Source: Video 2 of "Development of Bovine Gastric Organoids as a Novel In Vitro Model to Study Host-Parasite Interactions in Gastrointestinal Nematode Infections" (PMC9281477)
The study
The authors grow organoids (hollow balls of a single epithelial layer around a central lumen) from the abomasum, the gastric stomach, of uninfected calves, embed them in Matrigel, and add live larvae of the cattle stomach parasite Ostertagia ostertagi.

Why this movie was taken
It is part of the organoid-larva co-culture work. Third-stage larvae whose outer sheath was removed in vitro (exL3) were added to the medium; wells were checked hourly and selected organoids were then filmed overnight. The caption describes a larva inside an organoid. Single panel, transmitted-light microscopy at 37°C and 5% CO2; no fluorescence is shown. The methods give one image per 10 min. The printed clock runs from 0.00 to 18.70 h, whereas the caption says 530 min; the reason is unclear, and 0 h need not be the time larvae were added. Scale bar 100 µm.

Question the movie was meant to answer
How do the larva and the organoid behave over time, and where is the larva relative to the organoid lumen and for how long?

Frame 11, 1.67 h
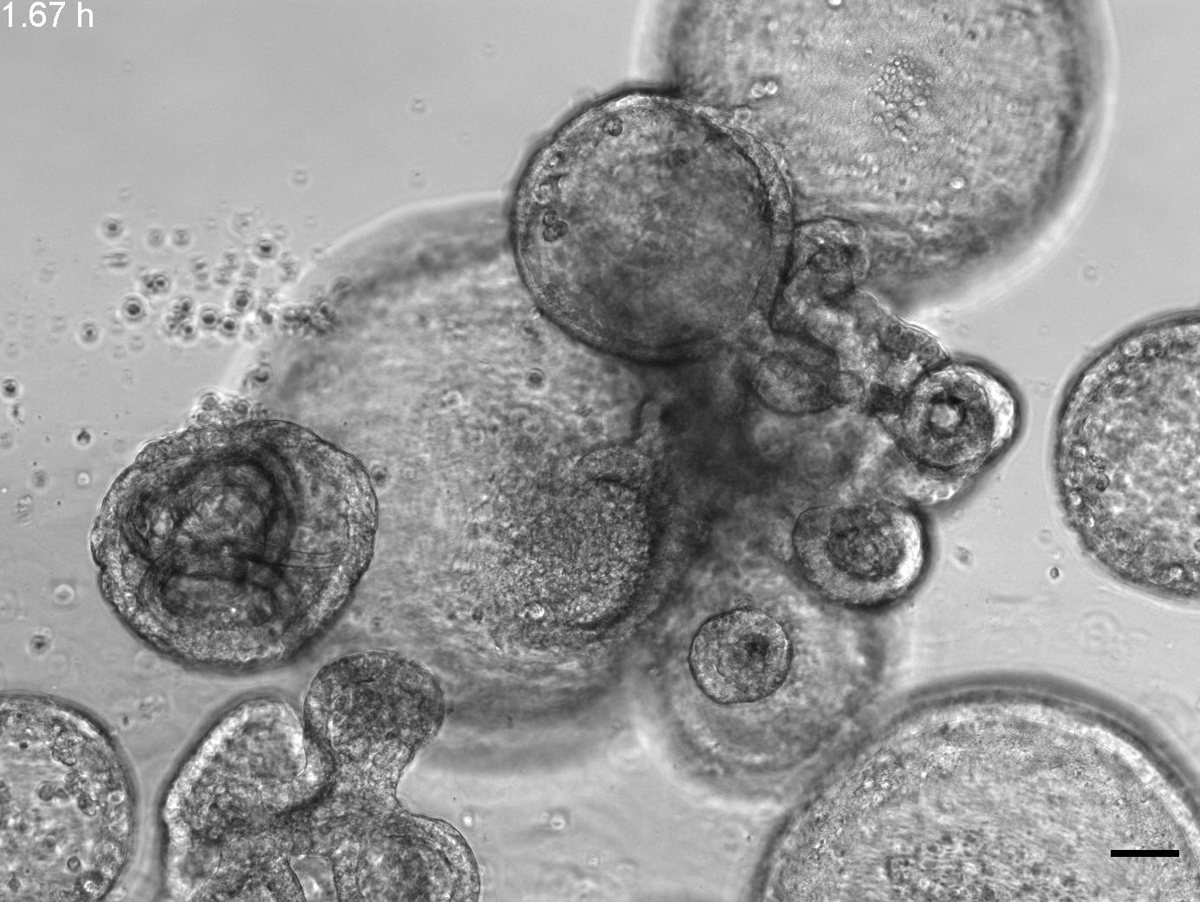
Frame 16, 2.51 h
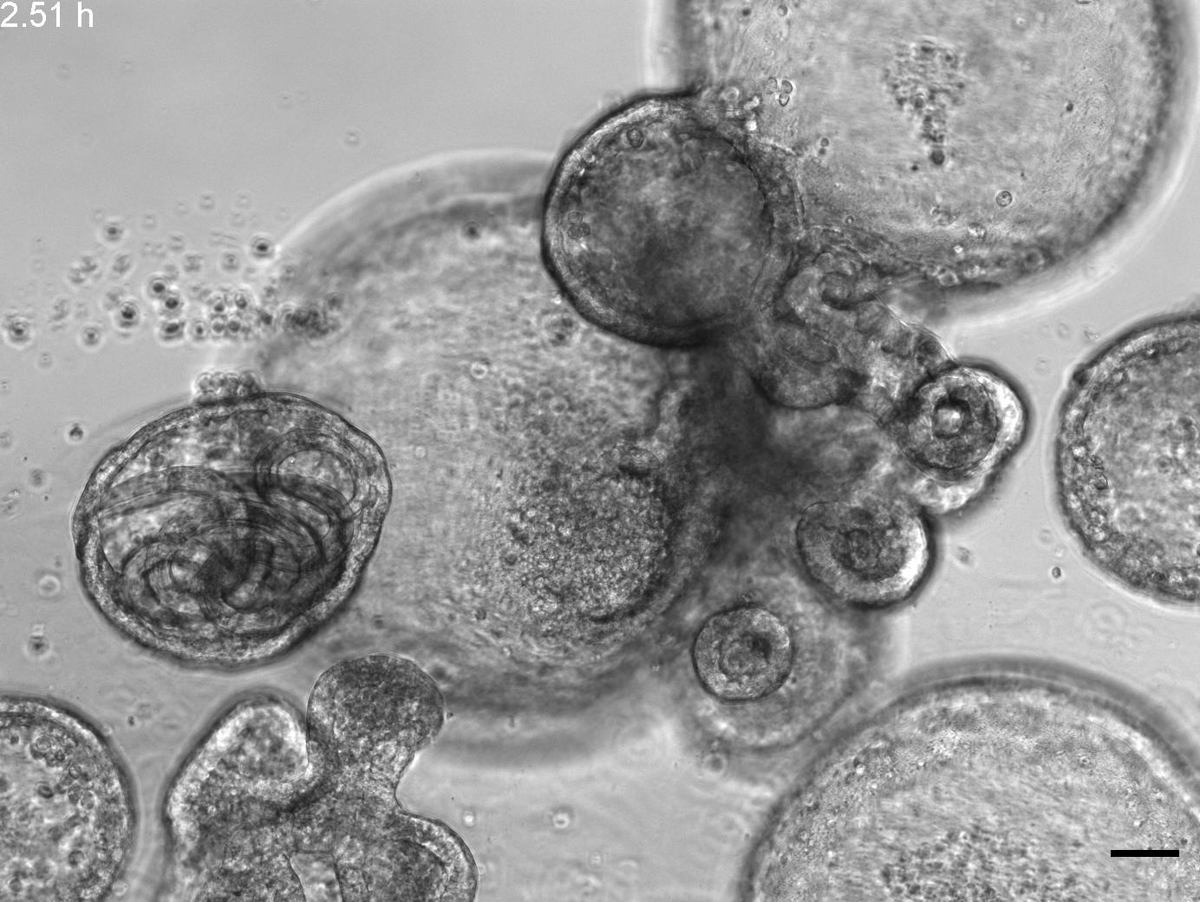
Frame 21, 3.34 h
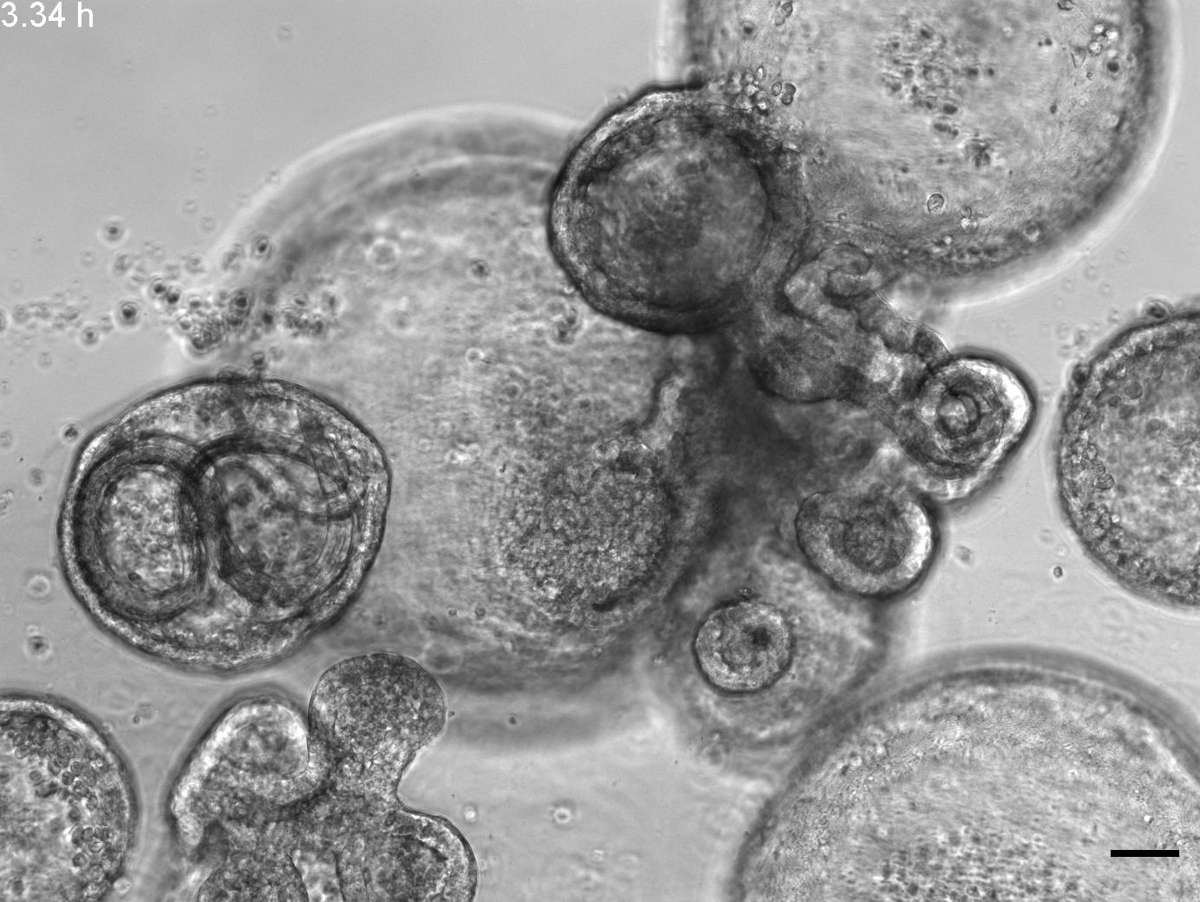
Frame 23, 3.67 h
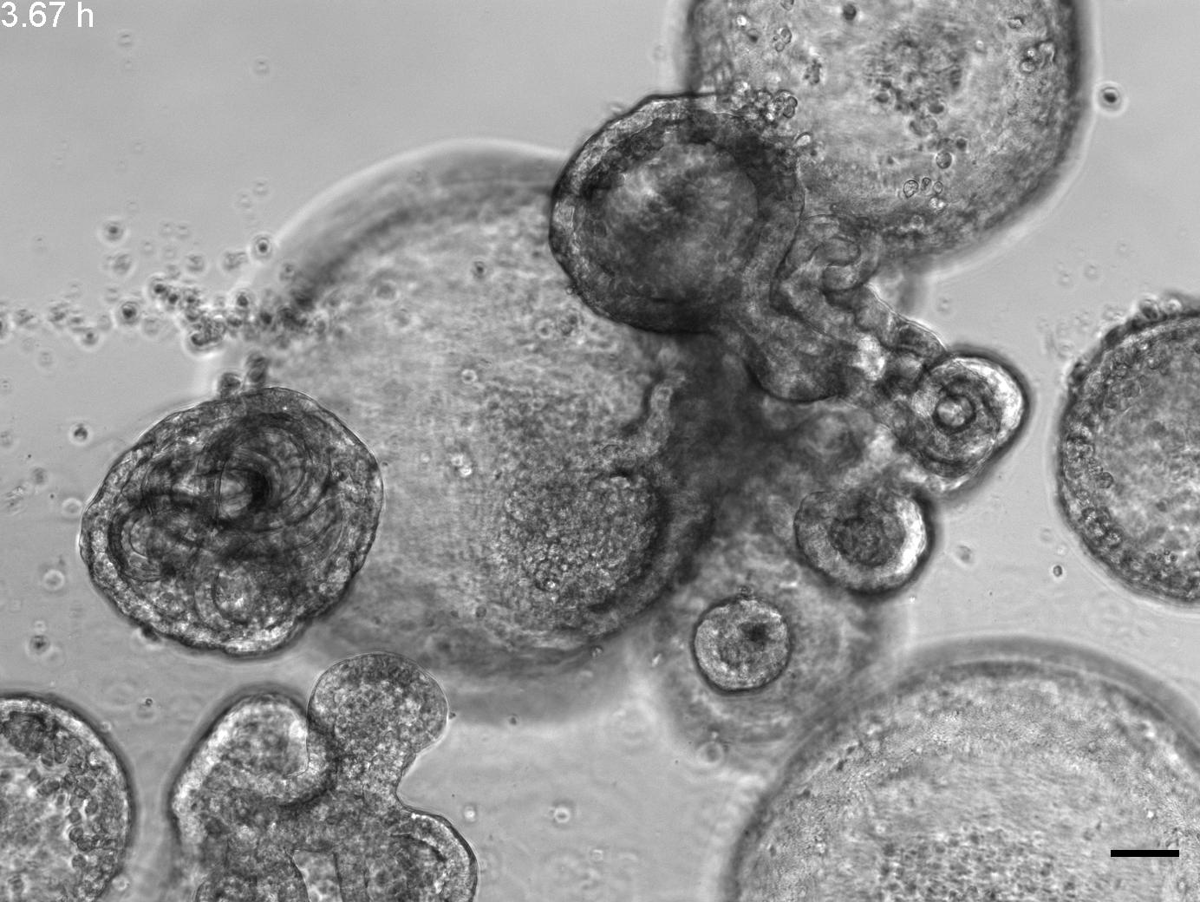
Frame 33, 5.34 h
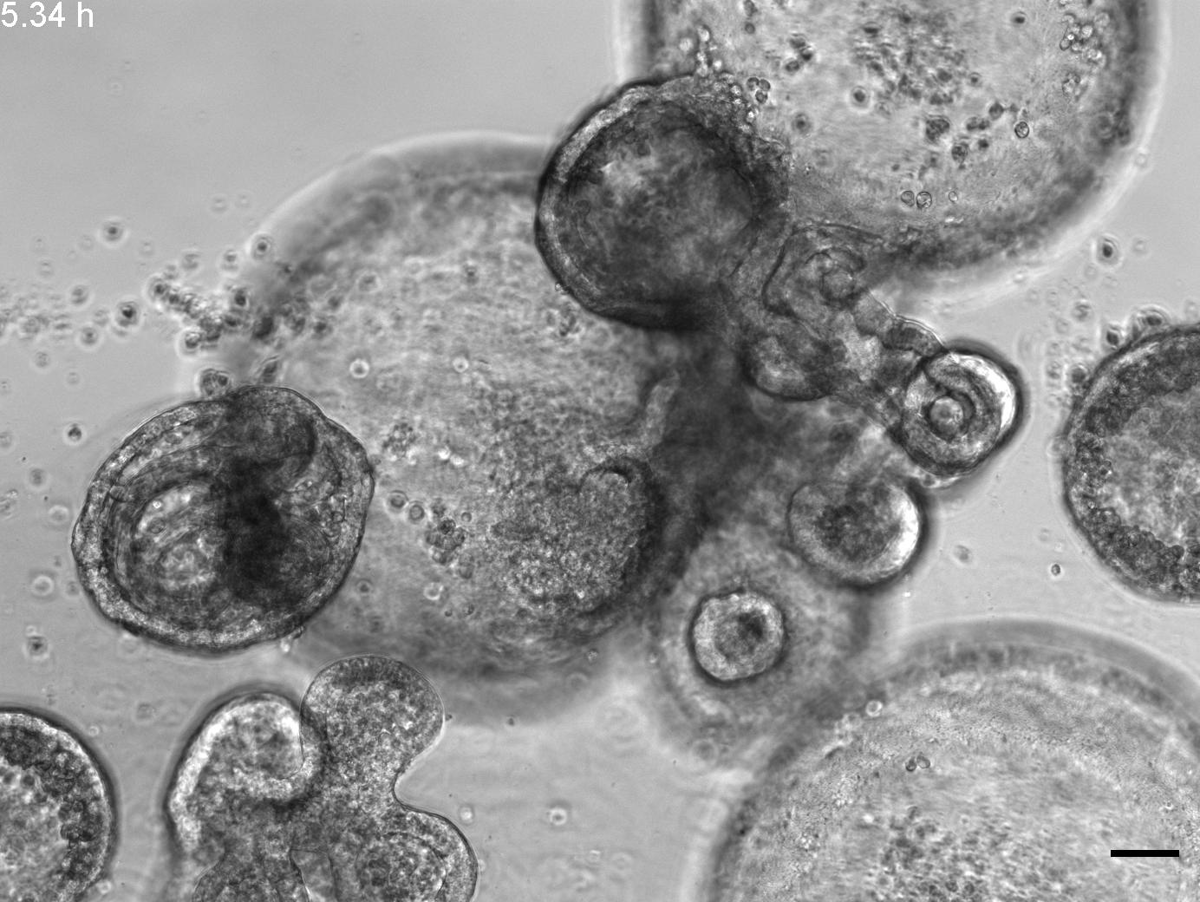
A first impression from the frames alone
The cyst bursts while occupied, yet later exceeds its burst size without leaking once the worms have gone. The frames show collapse at 1.50-1.67 h after about a one-third volume gain, repeated leaks while worms were inside, then smooth growth to about 1.8 times the starting volume by 18.70 h. A fixed size threshold for rupture therefore does not explain the burst. Inference: worm pushing, entry or damage lowered the failure threshold. Alternatively the epithelium became more compliant by spreading, adding cells or strengthening junctions after repeated rupture. Volumes assume a near-spherical shape, and this is one organoid.

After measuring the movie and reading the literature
Organoid bursts with worms, later regrows bigger
One stomach organoid holding worms collapsed several times and outgrew its bursting size once they had left, but neighbours with no visible worm also collapsed and regrew over the same hours, so a role for the worms is not shown.

Tests that are missing or adverse come first. The first reader said the idea would fail if worm-free cysts also leaked. They do: 2 of 3 followed in this field fall abruptly. Inflation by micropipette, junction imaging, 3D volume and more occupied cysts cannot be had from these data.

The observation holds for the 1 occupied cyst. Its volume rises 37% in 1.5 h, then halves within 10 min. The wall wrinkles and a plume of cells appears outside it. Over 52 occupied intervals there are 5 episodes with a fall above 10%. A worm is seen leaving at 8.52 h, and the cyst is empty one frame later. In the next 60 intervals no fall exceeds 4%. The cyst passes its burst volume near 12.9 h and ends 1.37 times above it. A single fixed size limit does not explain this cyst, if it stayed near-spherical.

That worms caused the difference is untested. A worm crossing is seen at none of the 5 larger falls. At the first, the free worm disappears from view and the coils inside look denser, which suggests entry, but that worm may have left the field. The source paper shows that an exiting larva leaves a hole, so damage by traffic is plausible.

The neighbours argue against a simple worm switch. The top-right cyst, with no worm in its visible part, falls about ten times and refills between falls; part lies outside the field, so a hidden worm is not excluded. The right cyst falls once. A small exposed organoid in Video 3 also collapses. The right and bottom-left cysts, with no visible worm, regrow smoothly during much of the left cyst's quiet period. Quiet growth is therefore not specific to worm departure and may reflect time in culture. Strengthening by rupture is not supported, as the top-right cyst fails at smaller sizes later.

The likeliest account combines larval products that make organoids swell, failure and refilling of swollen cysts, and extra holes from worm traffic in the left cyst. The source reports ballooning and exit, but the passages and figures opened do not describe collapse and regrowth; Supplementary Figure 9 remains unopened because the budget was spent. The nearest opened paper, PMC7903752, already describes sudden collapse and re-expansion in parasite-free organoids. What is left is the same kind of cycle in larva-exposed gastric organoids, with worm dependence unproven.

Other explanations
A. Pressure-driven rupture cycles, worms irrelevant (about 20%). For: about 10 falls in the worm-free top-right cyst, 1 in the right cyst, 1 event in Video 3; quiet late regrowth in worm-free cysts. Against: the largest left fall coincides with a change in worm load, and exit with another fall.
B. Wall became more compliant or stronger after repeated rupture (about 8%). For: final size exceeds burst size. Against: the top-right cyst ruptured more often yet failed at smaller sizes later; bottom-left outgrew its peak without abrupt rupture; no junction or cell-count data.
C. Resident worms weaken the wall by pushing without crossing (about 6%). For: falls at 21-22 and 30-41 have no visible exit. Against: crossings could be missed at 10-min sampling.
D. Measurement or focus artefact (about 1%). Against: plume, wrinkled wall, low drift at 10-11, inspected overlays.
Culture time (falling swelling drive later) may contribute to A and to the best account; it was not separable.

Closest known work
Nearest opened: PMC7903752 (passages). Pancreas and cholangiocarcinoma organoids inflate, suddenly collapse to about initial size and re-expand; modelled as osmotic rupture depending on cell division and organoid size. Same: rupture-refill cycles in a closed epithelial cyst without parasites. Differs: tissue, no larvae. Left as new: the cycle in larva-exposed bovine gastric organoids, and one occupied cyst outgrowing its burst size after worms leave.
PMC9281477 (source, opened): ballooning and exit hole, no collapse in the passages read.
PMC8456012 (opened, passages): Teladorsagia larvae enter ovine organoids; no collapse in the passages returned.
PMC8664257 (not opened, abstract): inflation-deflation cycles in Hydra.
PMC12807866 (not opened, abstract): permeability and lumen pressure.
PMC12921257 (not opened): review, unchecked.

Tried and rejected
Stage drift or focus jump: rejected for most falls by registration on a static neighbour, but not at 42-43 (about 11 px) and not tested at 71-72 and 84-85. The patch registration in a check was unreliable and not used.
Occupation as necessary for leaks: rejected by the top-right and right cysts.
One shared trigger: falls mostly do not coincide across cysts, though 21-22 with 22-23, 39-41 with 40-41, and 52-53 in two cysts are close; the last could be the departing worm.
Progressive strengthening by rupture: not supported by the top-right cyst.
Counting worms: overlapping coils made it unreliable.

